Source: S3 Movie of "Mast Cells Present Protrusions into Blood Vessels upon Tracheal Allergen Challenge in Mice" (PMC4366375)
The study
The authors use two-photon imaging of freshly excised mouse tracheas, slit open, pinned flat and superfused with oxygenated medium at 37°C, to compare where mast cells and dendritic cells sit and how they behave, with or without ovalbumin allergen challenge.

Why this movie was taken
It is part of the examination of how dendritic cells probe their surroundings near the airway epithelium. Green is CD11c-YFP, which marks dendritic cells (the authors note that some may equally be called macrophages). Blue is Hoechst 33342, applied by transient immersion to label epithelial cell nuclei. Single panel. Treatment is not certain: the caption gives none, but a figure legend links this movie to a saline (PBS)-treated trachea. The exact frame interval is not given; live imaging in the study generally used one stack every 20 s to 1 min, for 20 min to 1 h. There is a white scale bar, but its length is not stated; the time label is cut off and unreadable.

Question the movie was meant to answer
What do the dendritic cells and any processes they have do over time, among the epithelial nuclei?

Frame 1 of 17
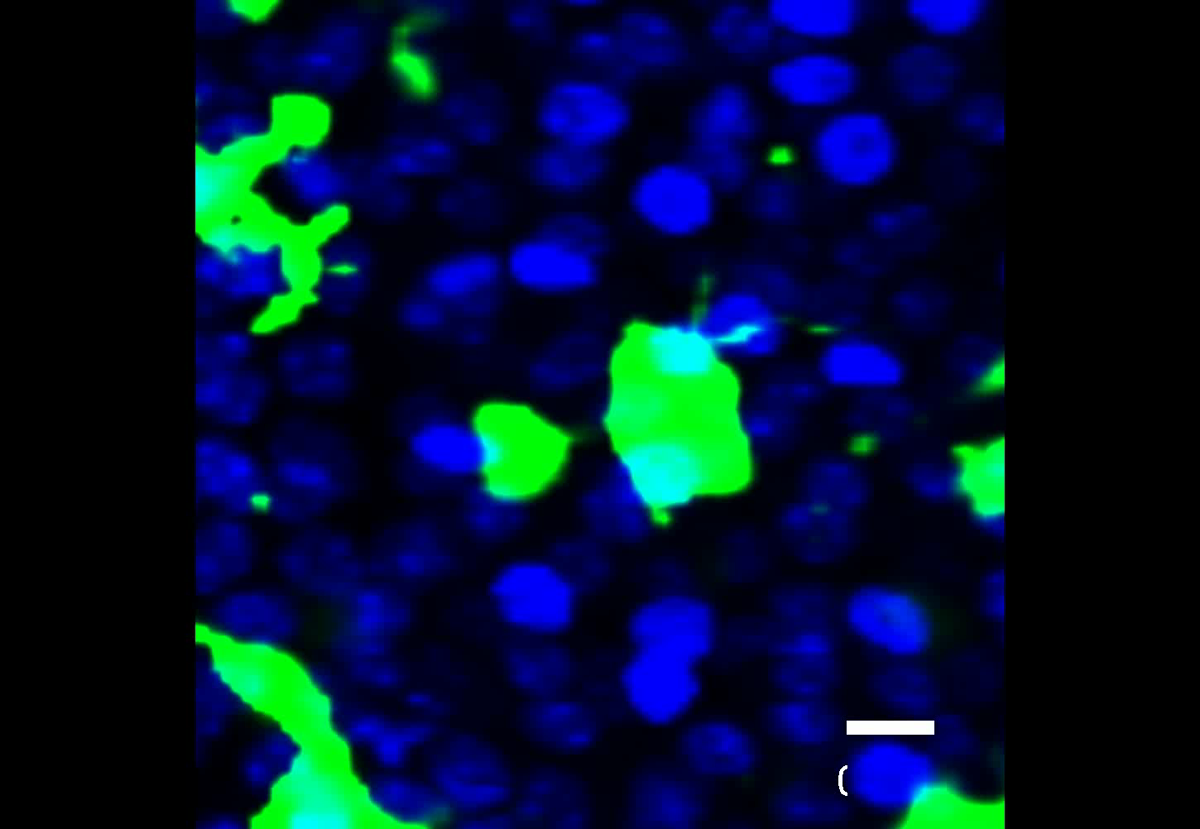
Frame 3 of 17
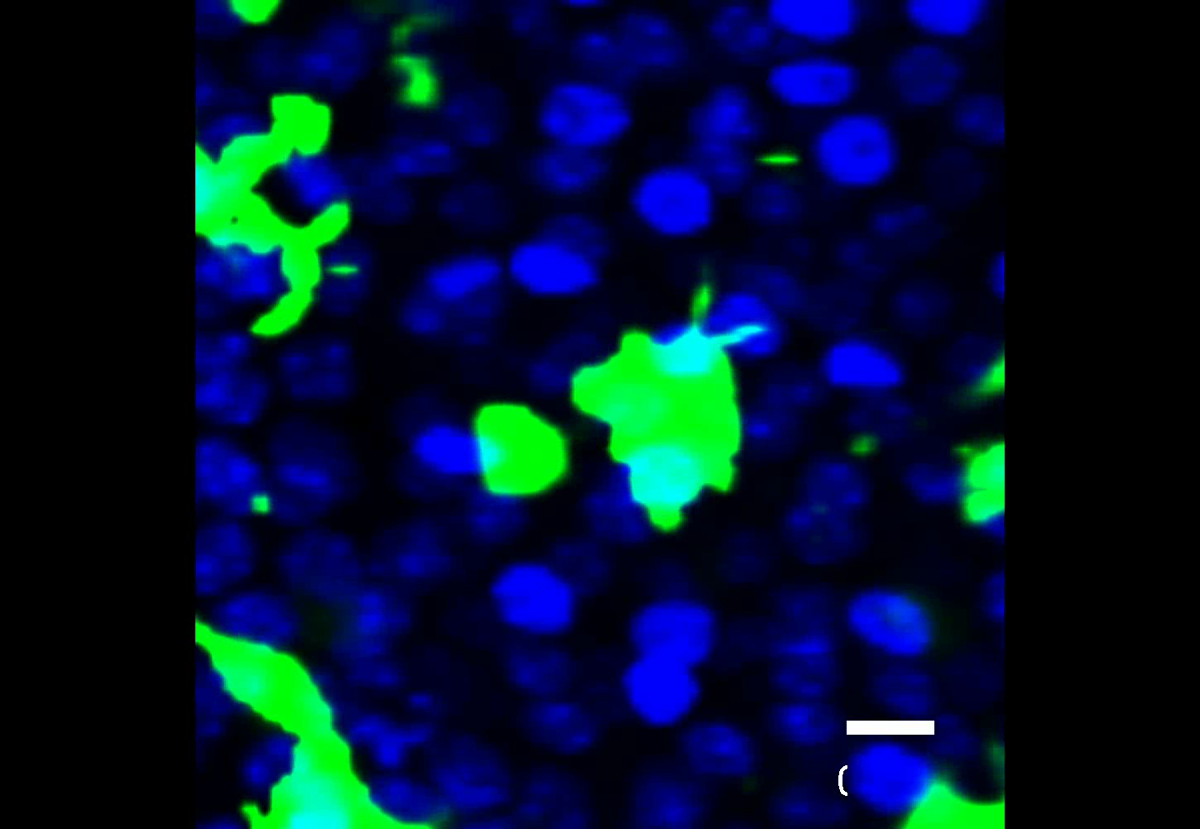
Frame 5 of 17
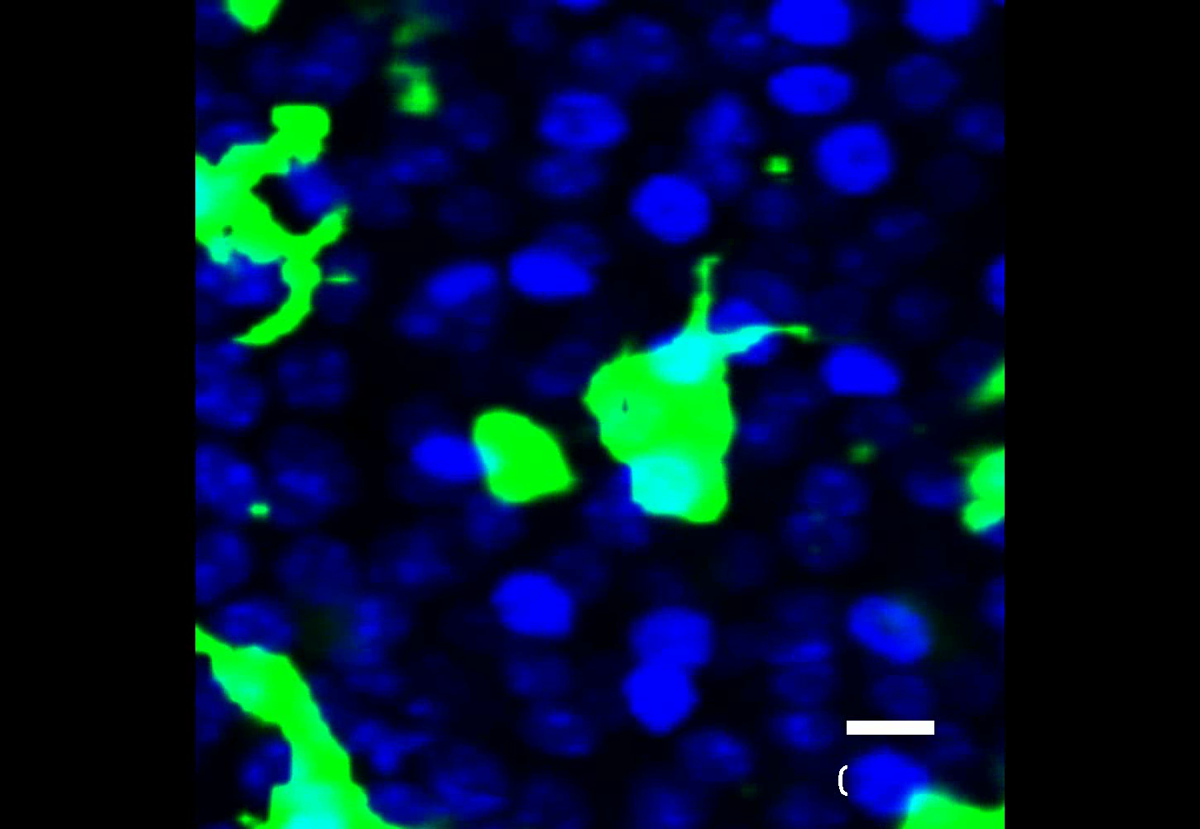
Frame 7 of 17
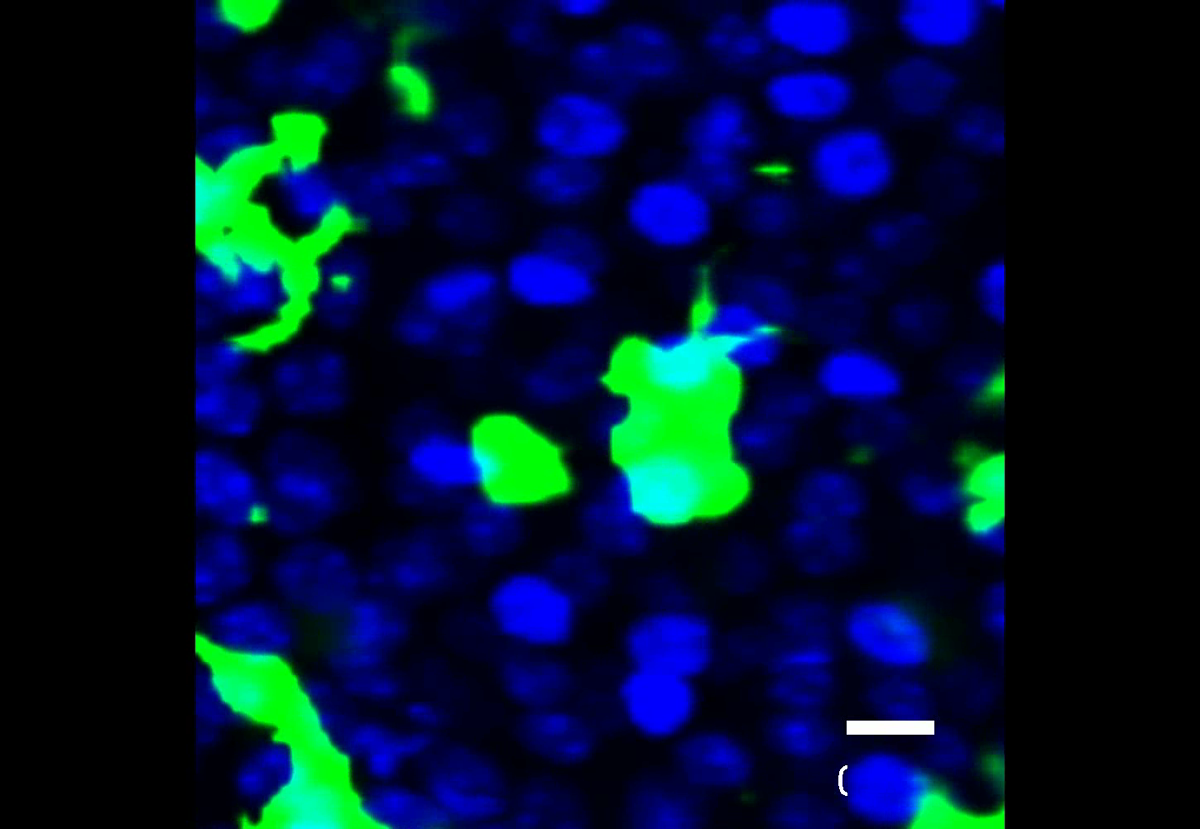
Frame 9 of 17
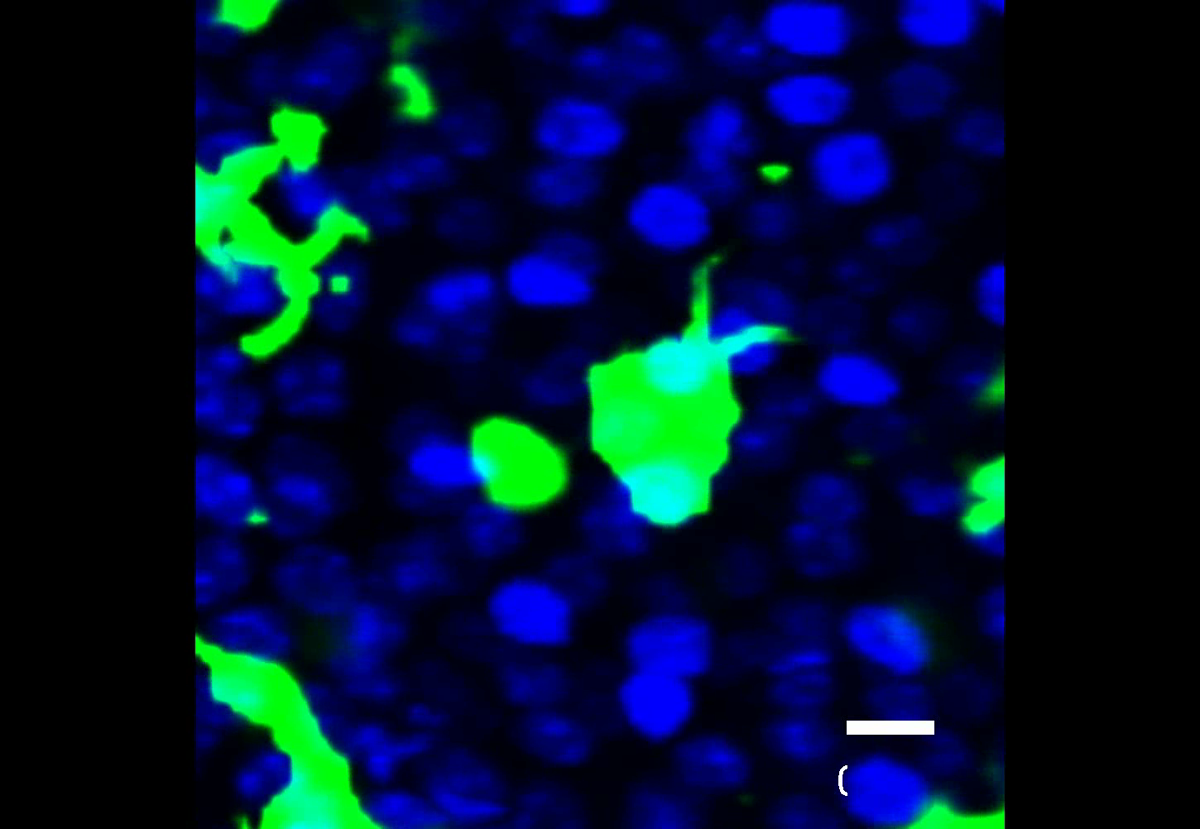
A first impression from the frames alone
One process repeatedly extends along the same path. Seen: after each withdrawal the process reaches out again on nearly the same line (frames 4-5, 8, 11-13), and the beaded trace in frame 1 already lies on it. Random probing should vary in direction over so many cycles. Inference: an epithelial junction or groove may guide it, or a strand too thin to detect may persist and refill, so that apparent retraction is partly draining of cytoplasm. The second option would mean the cell keeps a hidden, longer sampling network.

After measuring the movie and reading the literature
Immune cell's arm re-extends along one line
In a living mouse windpipe, one thin arm of one dendritic cell lengthened again three times in 16 minutes along nearly the same line, but it always kept a stub pointing that way, so the repeat needs no special track.

What cannot be tested comes first. The movie has no junction label, no raw z-stack and a black level clipped near zero, and only one process was measured in detail. Neither a guide nor a hidden strand can be shown or excluded.

What is seen: a large CD11c-YFP cell sends one thin process to the right, over one nucleus and along the edge of the next. After removing drift, it reaches far in frames 1-2, 4-5, 8 and 11-14 and is shorter in 3, 6-7, 9-10 and 15-17. That is three seen re-extensions, and 3 of 3 follow the earlier line. In the nine long frames the tip angle varies by 1.7 degrees and tip height by 13 px, about 1.3 native pixels. The upper process of the same cell bends by nearly 20 degrees, so a change would have been found.

The inference drawn from this was too strong. A stub remains in 17 of 17 frames, so each reach starts from a base already pointing that way and random directions are not the right comparison. Two of the three pull-backs between reaches are shallow, and their depth depends on the threshold. In S1, the only other movie able to test it, one hand-picked leg kept its axis while changing length, though its angle swung by 9 degrees. An ordinary persistent dendrite explains this most simply; the cause of its direction is untested.

Some results speak for a remaining strand: a bead beyond a dark gap in frame 2, and lane signal above 95% of background windows in frames 3, 15 and 16. Seven of ten lane tests did not reach that level, and part of the faint signal follows a nuclear edge as bleed or compression would. Depth is a further rival: the two processes change length together (p 0.04) and one speck fades, but nine other green structures do not follow the cycles.

The paper reports dendrites extending and retracting over minutes and shows this cell in Fig 4B at 0, 11 and 16 minutes, labelled OVA-challenged, so the link to the saline panel looks like a labelling slip. Line reuse is not mentioned. The nearest opened paper, PMC2583051, describes repetitive dendrite cycling in skin Langerhans cells. What is left as new is small: a measured line, within pixel limits, for one process in one tracheal cell.

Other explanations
1. A strand too thin to see stays out and refills, so retraction is partly draining (about 15%). FOR: signal beyond a gap in frame 2; at green >6 five withdrawn frames still show points far out; frame 16 keeps a weak bead (4.1 grey levels; 0.95% of background windows as bright), frame 15 reaches 2.9% in the near lane, frame 3 2.0% in the far lane. AGAINST: of ten lane tests in five withdrawn frames, three fall below 5%, uncorrected and taken as the best of ten rows; frames 7 and 17 have none. A faint arc follows a nuclear edge, as colour bleed or compression would. About 88% of background green is 0 or 1, so absence is not shown either.
2. A junction or groove guides it (about 10%). FOR: the line passes over one nucleus and by the upper edge of the next; it is straighter than the upper process. AGAINST: no junction or matrix label; the Fig 4B side view puts the traced process below the band of epithelial nuclei.
3. The process moves in and out of the projected depth, or is cut by coarse z sampling (about 10%). FOR: one speck fades from 181 to 8, suggesting slow depth drift; frame-to-frame length changes of the two processes correlate (rho 0.51, p 0.04; r of levels 0.51); Results give 5 um steps, Methods 1 um. AGAINST: green intensity of nine other structures does not follow this process (all p > 0.14) and nuclei stay steady. Many of those structures are thick or saturated, so they are weak depth gauges; tilting of this process alone is not excluded.
4. Straightness exaggerated by 10 px rows, interpolation and compression. Limits the precision claim; does not create the reaches.

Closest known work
NEAREST: PMC2583051 (passages opened): skin Langerhans cells show 'occasional repetitive dendrite movement', dSEARCH, citing Nishibu 2006, which I did not read. Same: sessile cell, cycling dendrites. Left as new: the count and the measured line of one process in trachea; no path measurement was found in the passages read.
PMC4366375 (opened, source): same cell, extension and retraction over minutes; line reuse not stated.
PMC9560158 (passages): bronchus-associated macrophages with dendrites 'continuously extended and probing' and little body displacement; path not addressed.
PMC4754344 (passages): epididymal basal cells lengthen and shorten one projection along an axis; epithelial, period 135 min.
PMC3458805 (passages): tracks whole airway DC; no dendrite paths found.
PMC12516128 (passages): zebrafish Langerhans dendrites extend and retract while the body pauses; path reuse not found.

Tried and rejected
Whole-tissue drift as the cause of cycles: drift is smooth while reaches alternate. Cyclic focus change: nine other green structures and the nuclei do not follow, with the weakness noted under rivals. Synchrony of the two processes: length changes correlate (rho 0.51, p 0.04), integrated intensity changes do not (r 0.24, p 0.37); left open. Persistent strand: flanking windows looked slightly positive, less so against the wider background null. Bleaching not tested directly; reaches in frames 11-14 are as long as in 1-2. Green saturates in the cell body and stub, so refilling volume could not be measured. No multi-process angle statistics were made.

